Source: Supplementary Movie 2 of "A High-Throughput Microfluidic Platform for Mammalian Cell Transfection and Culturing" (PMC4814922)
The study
The authors build a microfluidic chip in which human HEK 293T cells are loaded into small chambers (500 µm across, 30 µm high) over dried spots of lipid-DNA, take up the plasmids there, and are cultured and imaged. They use it to test a synthetic two-component signalling circuit.

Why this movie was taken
It follows the circuit's reporter over time in one chamber. Cells received four plasmids: DcuS (a histidine kinase, 59 ng), DcuR (a transcriptional regulator, 444 ng), a DcuR-responsive AmCyan reporter (665 ng) and tdTomato as transfection control (296 ng). DcuS responds to C4-carboxylates in the medium and passes phosphate to DcuR, which is designed to switch on AmCyan. Only the AmCyan channel (cyan) is shown; companion movies show the same chamber for tdTomato and in brightfield. Widefield fluorescence, 20x objective, single panel; about one image per hour, 6 to 53 h after transfection (stated for the companion tdTomato movie). No clock or scale bar visible.

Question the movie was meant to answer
Does the AmCyan signal in the transfected cells change over time, and if so when and in which cells?

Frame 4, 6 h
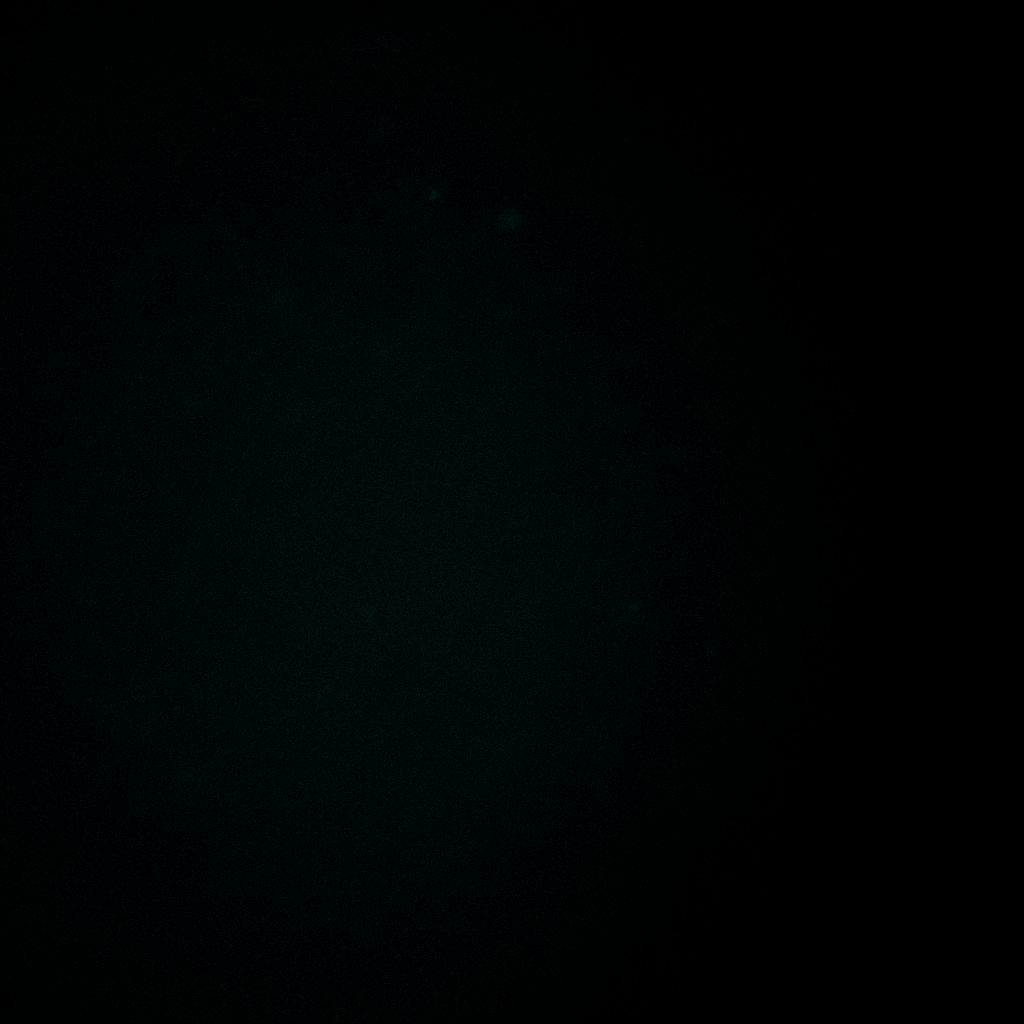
These HEK 293T cells are being made to run a bacterial signalling pathway that human cells lack. In bacteria, DcuS is a membrane kinase that senses C4-carboxylates, phosphorylates itself on a histidine and passes the phosphate to an aspartate on DcuR, which then binds its target promoters. Here, DcuR should drive AmCyan, so fluorescence reports the whole chain, but not necessarily the ligand: in E. coli DcuS is permanently active without its transporter partners (PMC8307970), and DcuS-DcuR phosphotransfer is constitutive in mammalian cells (PMC7303213). Leaky transcription could add to this. A cell must acquire all three circuit plasmids to respond fully, and differences in plasmid dose should make the response uneven between cells. The movie asks when the reporter rises and in which cells.

At 6 h the circuit has almost no detectable output, although transfection has begun: the companion movie of the same chamber already shows about seven tdTomato-positive cells among many cells. Of the two clearest AmCyan spots, the larger lies on a tdTomato-positive cell and may be an early expresser, whereas the smaller has no tdTomato and is more likely autofluorescent debris. A barely visible trace lies on another tdTomato-positive cell, and the haze is background. That fits a cascade still being built, since DcuS and DcuR must accumulate before AmCyan can be made and mature. In this channel alone, darkness says nothing about cell number or DNA uptake.

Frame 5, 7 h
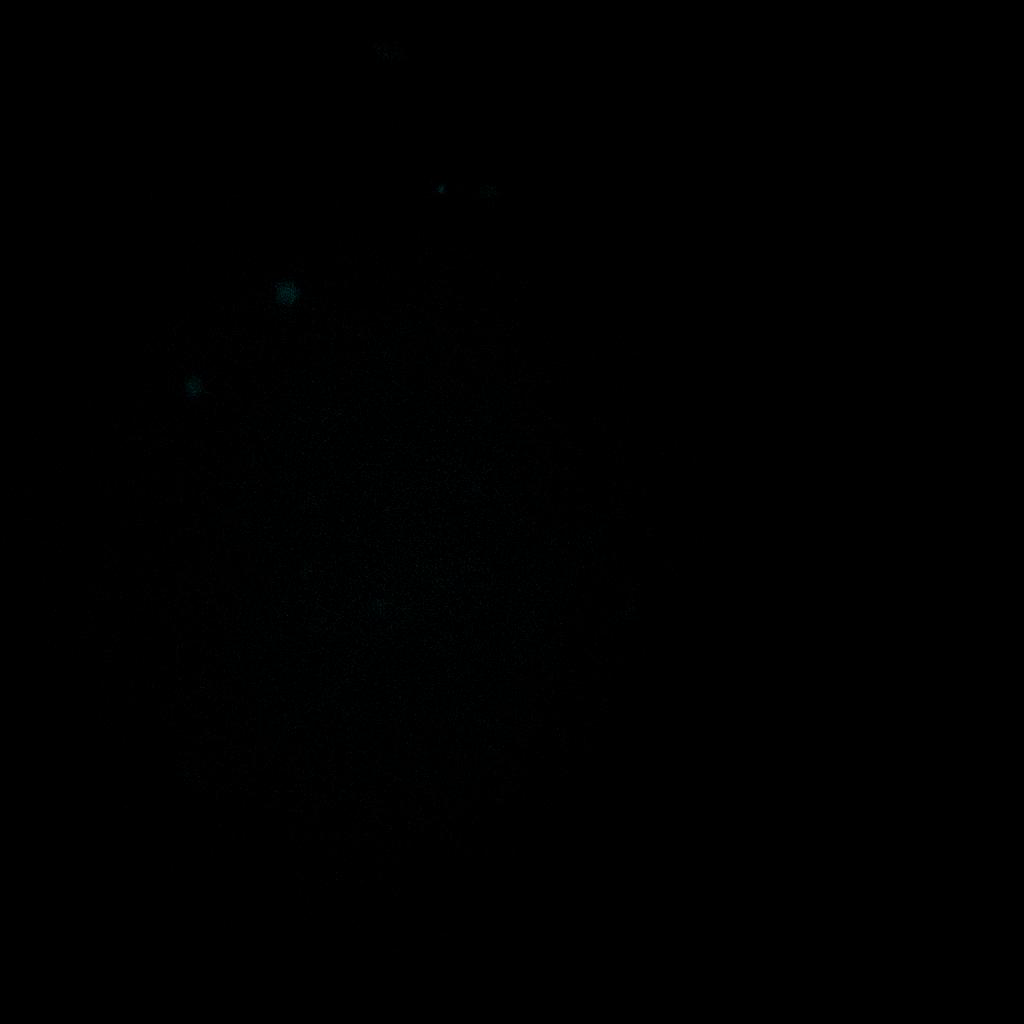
Nearly all cells still show no detectable circuit output, but two compact, rounded cells now stand out near one side of the chamber. Both lie exactly on tdTomato-positive cells in the companion movie, so they are transfected cells rather than autofluorescent debris, and AmCyan is probably just becoming detectable in them. The brighter one was already tdTomato-positive at 6 h with a bare trace of AmCyan. Seven hours is early but plausible for a strong expresser, and leaky reporter transcription would look the same.

Of the two spots seen at 6 h, the smaller stays near its original place without tdTomato, as debris would. The other is a tdTomato-positive cell that has crawled or drifted one to two cell widths and shows less AmCyan. The haze has dropped to nothing over the whole field, which points to a change in imaging or display settings, so brightness cannot be compared between these two frames.

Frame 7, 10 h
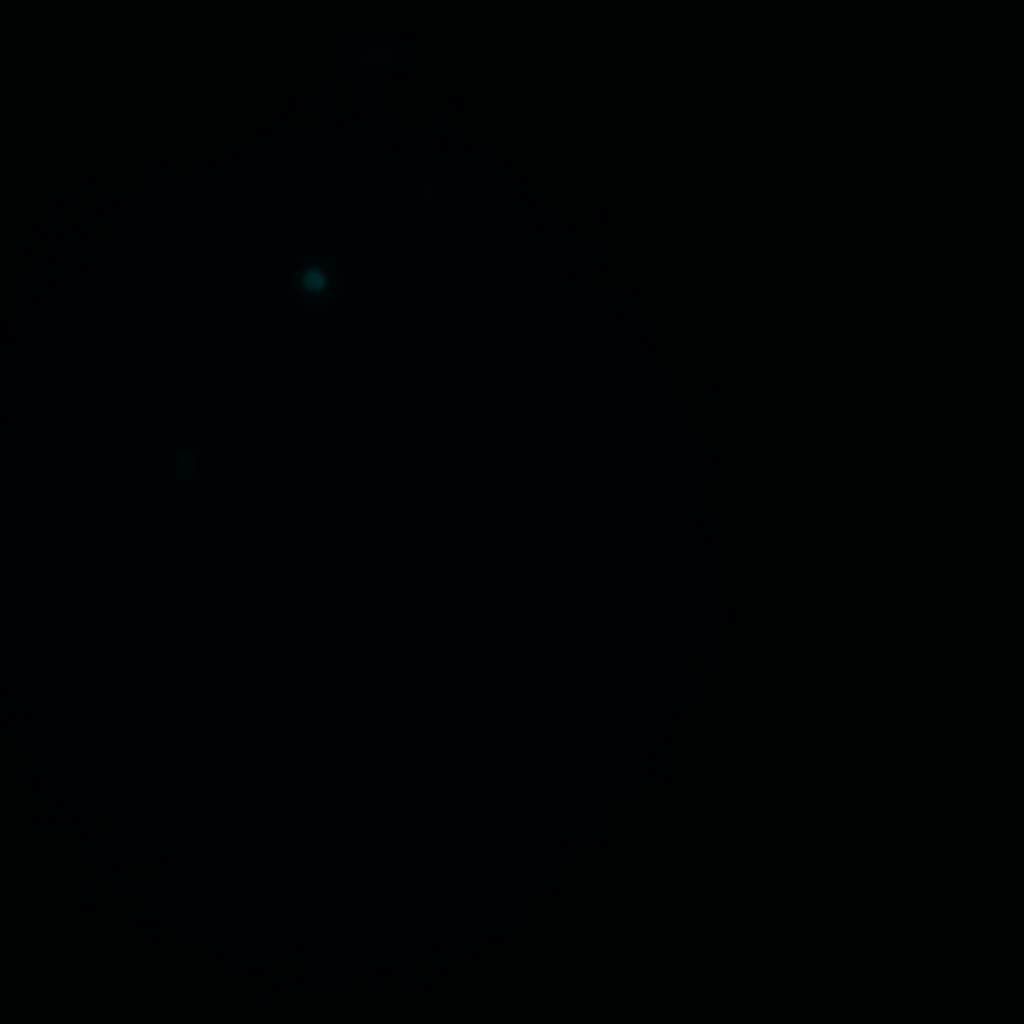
The circuit is still below detection in nearly all cells at 10 h, so there is no population-wide AmCyan rise yet. The bright cell of 7 h is still there: an intermediate image and its tdTomato signal follow it continuously over about one cell width. Its AmCyan looks no brighter than at 7 h only because the imaging settings changed again; between that intermediate image and 10 h, at constant background, its peak nearly triples while its tdTomato also rises. Two reporters accumulating together identify a living, transfected early expresser, whether AmCyan comes from DcuR activity or promoter leak.

The second cell is also the same one. Its tdTomato signal traces it in two steps of roughly one and a half to two cell widths each along the chamber side, which suits a loosely attached or crawling cell. Its AmCyan is weak but rising. The small spot without tdTomato is almost undetectable under these settings. Only about three of a dozen tdTomato-positive cells show any AmCyan, so taking up the control plasmid has not been enough for early circuit output.

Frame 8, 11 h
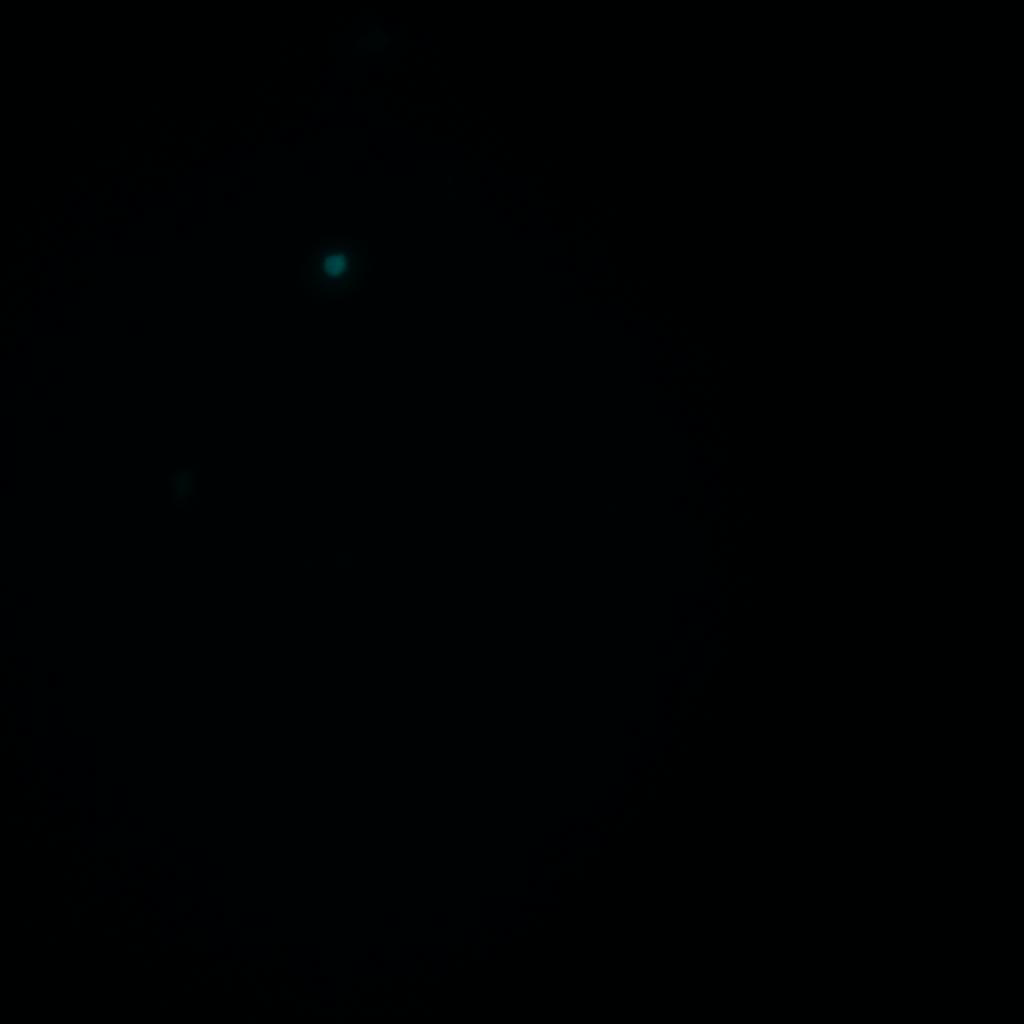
AmCyan is probably accumulating in the leading cell, which is clearly brighter than an hour ago while the surrounding background has hardly changed, so stronger illumination is an unlikely cause. The weaker object also brightens slightly and keeps its small, elongated shape. Continued synthesis and maturation of a stable reporter would give this gradual rise, whereas autofluorescent debris should not keep gaining signal, so I now favour living early expressers over the dead-cell reading for the brighter one. A focus change could still contribute, and this channel cannot separate DcuR activation from promoter leak.

The two objects shift in different directions, the brighter by roughly a cell's width and the weaker by less, so stage drift alone cannot explain it. Such steps are within reach of a crawling or loosely attached cell. A faint signal at the chamber's narrow opening is also slightly stronger, but too weak to assign to a cell. Everywhere else reporter output remains undetectable.

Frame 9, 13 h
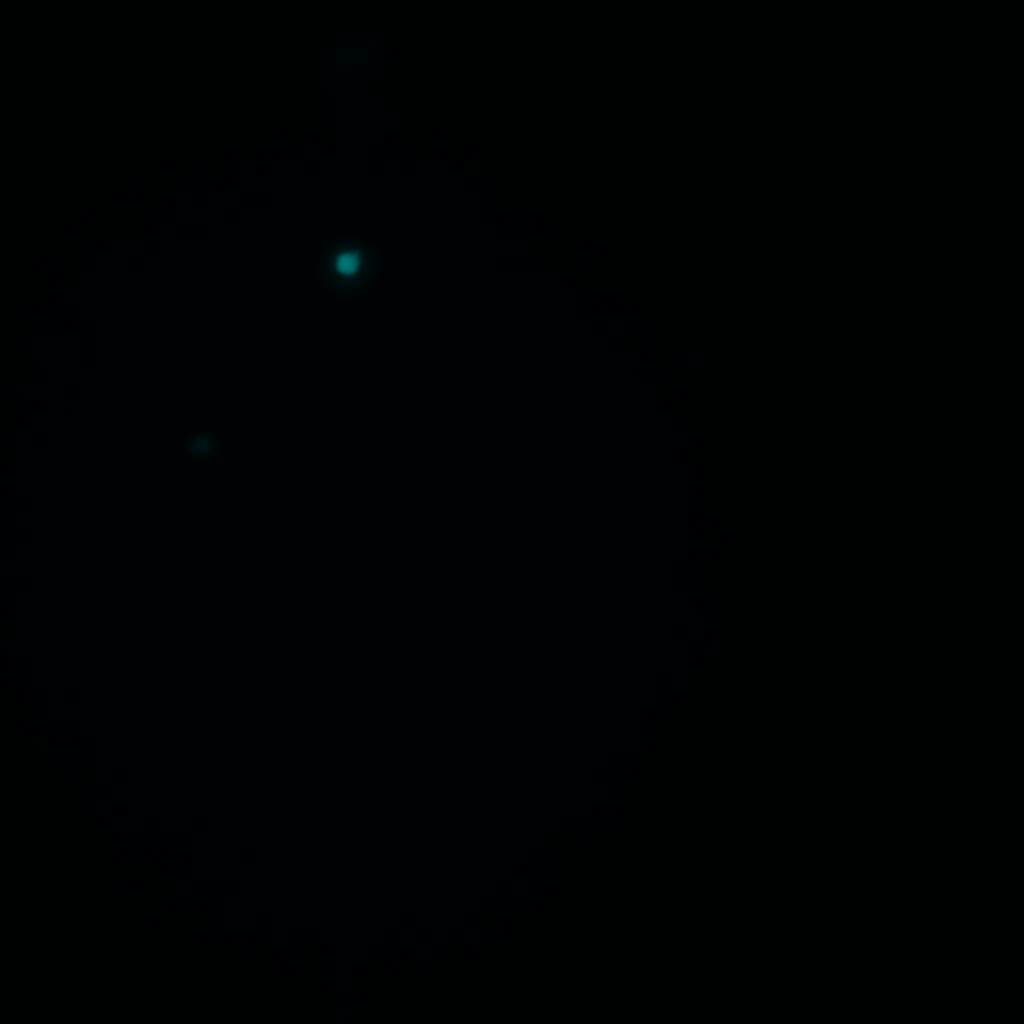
AmCyan keeps accumulating in the leading cell, which is more than half again as bright as at 11 h with little change in its size. That supports a living cell whose synthesis and maturation of reporter outpace loss, rather than fixed autofluorescence, although promoter leak could still drive it. The cell has shifted only about half its width and stays rounded, but a short pointed projection on one side is now more distinct. This may be the start of spreading, with AmCyan filling a protrusion and making it visible, or it may be a bleb or a touching neighbour.

The second cell is still dim but has about doubled its AmCyan, while going from elongated to rounder and moving about two cell widths toward the chamber opening. Its tdTomato rises strongly over the same interval, and summed AmCyan doubles as well as the peak, so it is a living expresser gaining reporter rather than a cell merely rounding up or going out of focus. No other cell has clearly switched on AmCyan, so the rise is confined to rare cells, probably those with favourable plasmid doses.

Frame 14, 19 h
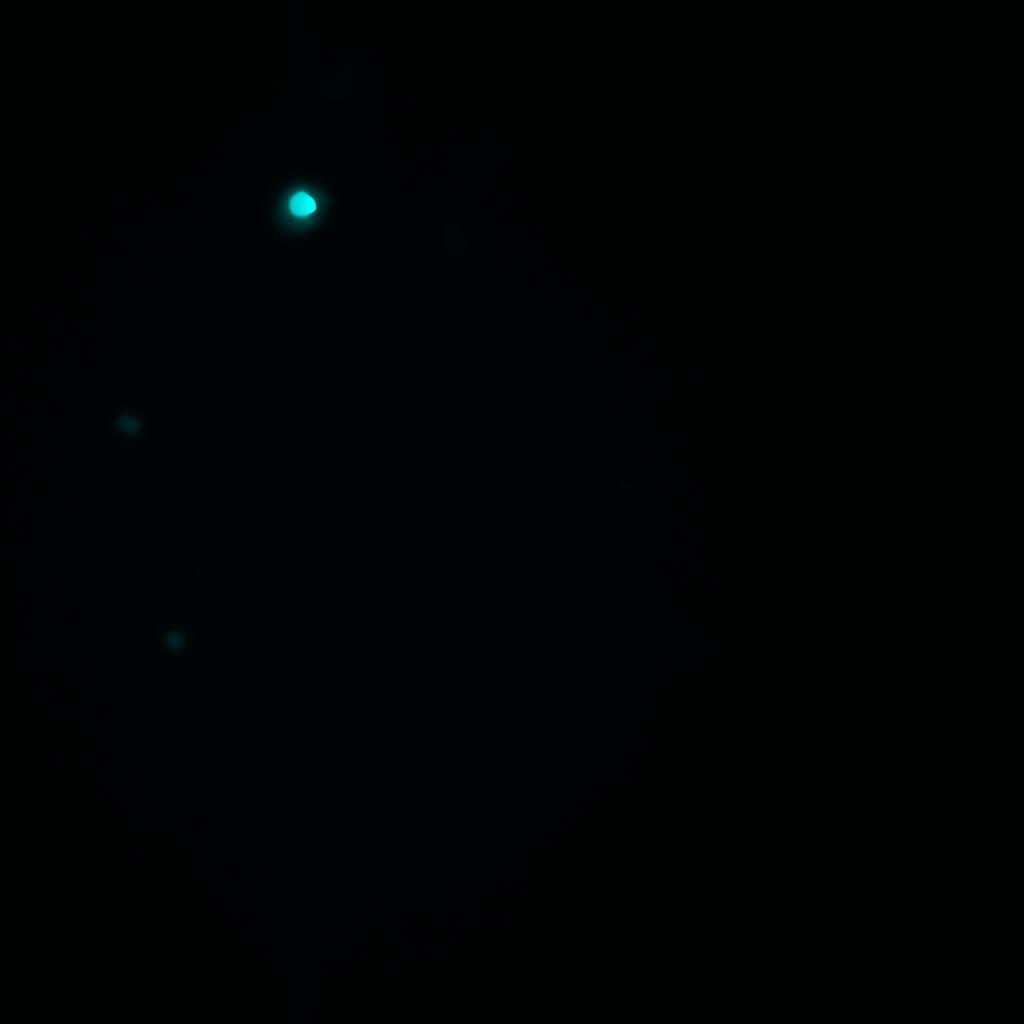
The circuit's output is now growing in more than one cell. The leading cell accumulates AmCyan throughout the six hours and reaches display saturation in its centre by 18 h, so any further gain will be understated. Such sustained synthesis argues strongly for a living cell, though not for DcuR activation over promoter leak. It stays rounded while moving about three cell widths toward the chamber opening. The projection at 13 h vanished within an hour, so it was not the start of lasting spreading; the blunt point appearing from 18 h may be a new protrusion.

A third cell switches on farther from the opening: it is barely detectable by 17 h, then brightens nearly in place. A tdTomato-positive cell had occupied that place for several hours, so this is onset of AmCyan in a resident, already transfected cell. The second cell roughly doubles its AmCyan, moves about three cell widths toward the chamber's side and changes between elongated and rounder outlines. A faint, broad cell to one side also starts to rise from about 17 h. Since the third cell expressed tdTomato well before AmCyan, its delay probably lies in building the circuit or in its share of circuit plasmids, not only in nuclear entry of DNA.

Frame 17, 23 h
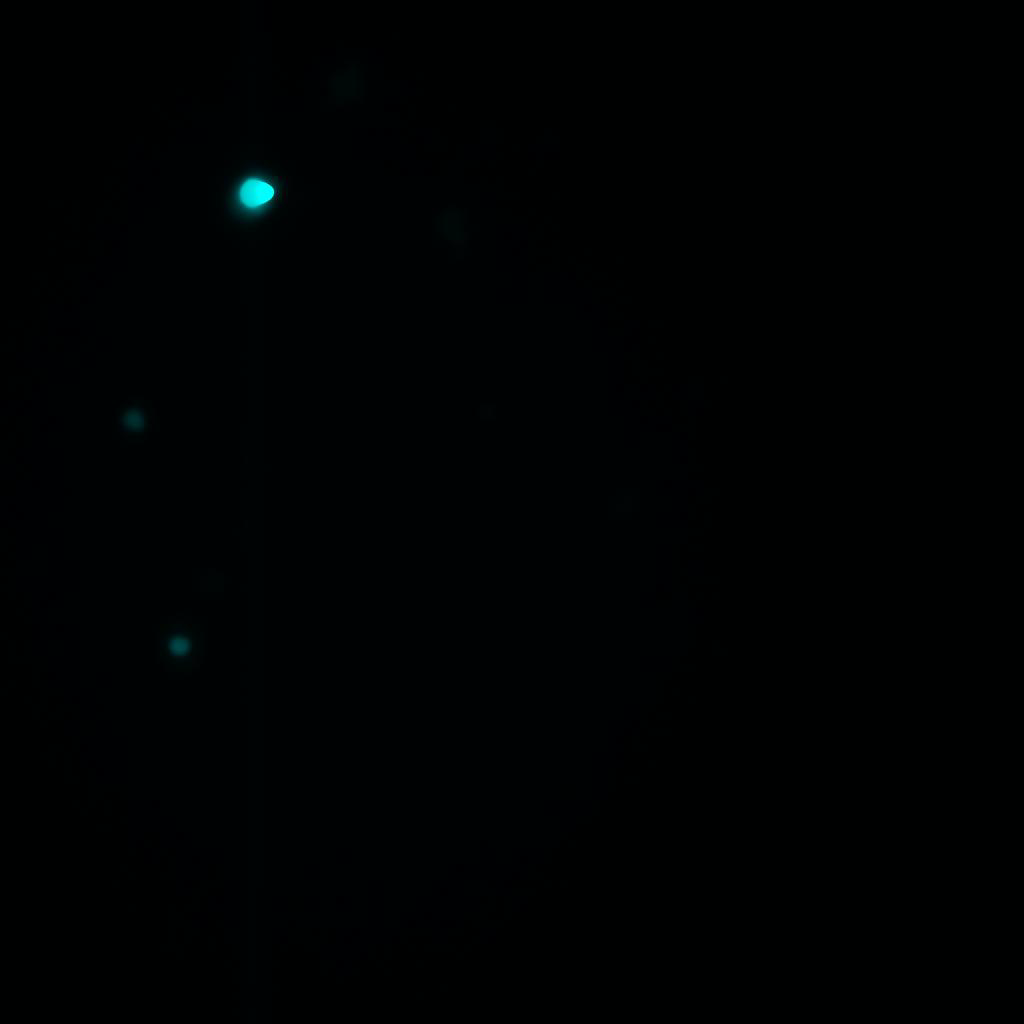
The circuit's output keeps building in the same few cells, with no wider wave of onset. The third cell, farthest from the opening, shows the clearest gain: it brightens steadily, nearly in place, and by 23 h outshines the second. This sustained rise supports a living late starter, whose reporter is probably still being made faster than it is lost. The second cell gains little and returns to a compact, single outline after changing shape from hour to hour, so one reshaping cell is likelier than a touching pair.

The leading cell is at display saturation, so its apparent enlargement may be partly brightness rather than growth. Its blunt point has lengthened into a persistent taper while the cell moves nearly two widths, about three quarters of that in the last hour, partly away from the taper. A trailing attachment would fit better than a leading protrusion. The faint, broad cell to one side continues a slow rise, while the one near the opening gains little; both are weak expressers rather than passing blur.

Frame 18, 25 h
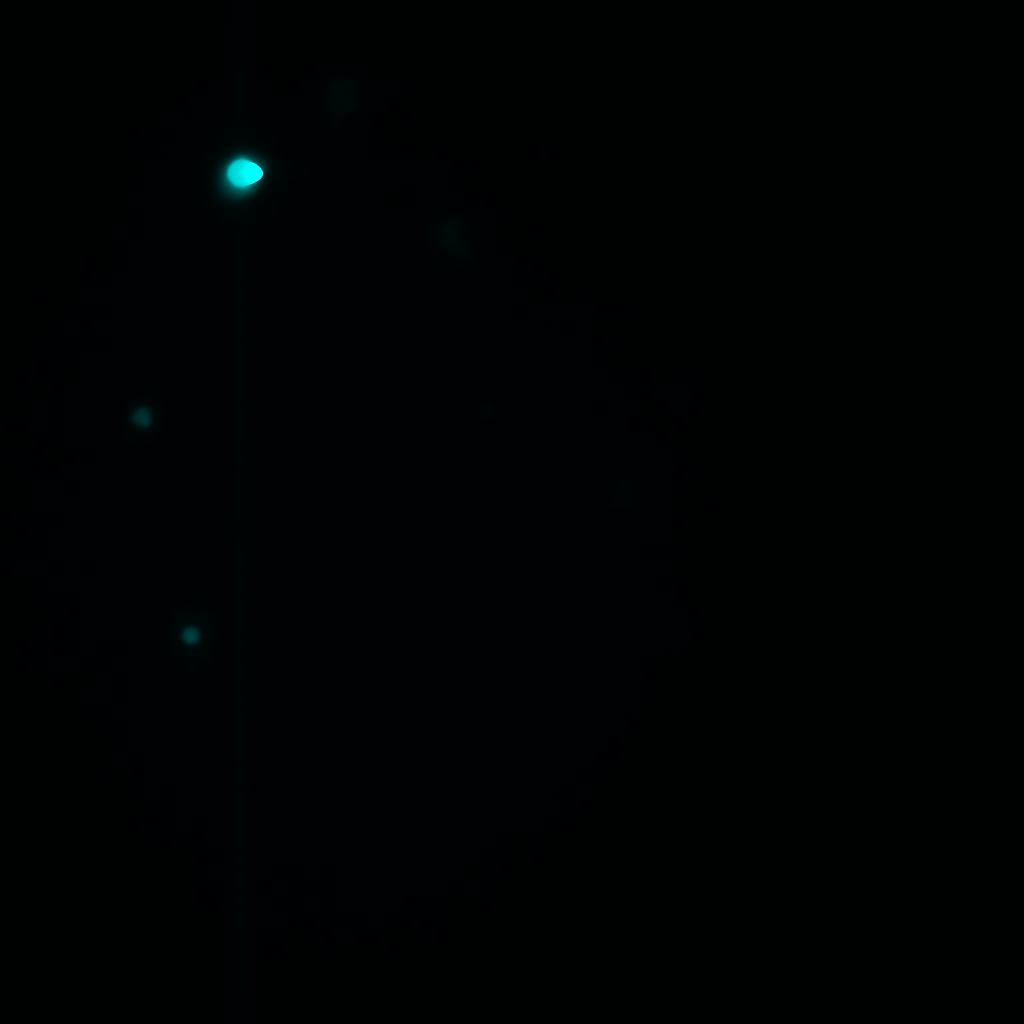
The third cell's rise has reversed: between 23 and 25 h it loses about a fifth of its AmCyan, and tdTomato at the same place falls by a similar fraction. The second cell does not dim, so a general illumination change is unlikely. A drop in both reporters points to the cell itself, perhaps starting to fail or rising out of focus, rather than to circuit shut-off. A fainter neighbour, visible mainly by tdTomato, loses its signal completely in the same step after becoming larger and rounder, as a swelling, lysing cell might. No new cell clearly switches on, and the leading cell remains saturated, so its true output cannot be followed.

The cells keep shifting in different directions although the chamber itself is still. The leading cell moves under one cell width toward the opening, keeping its taper but travelling mostly sideways to it, which weakens my trailing-attachment reading at 23 h; a fixed contact with an unseen neighbour is also possible. The second cell becomes somewhat triangular, continuing its reshaping. The faint cell to the side gains slightly, as a spread, weak expresser would.

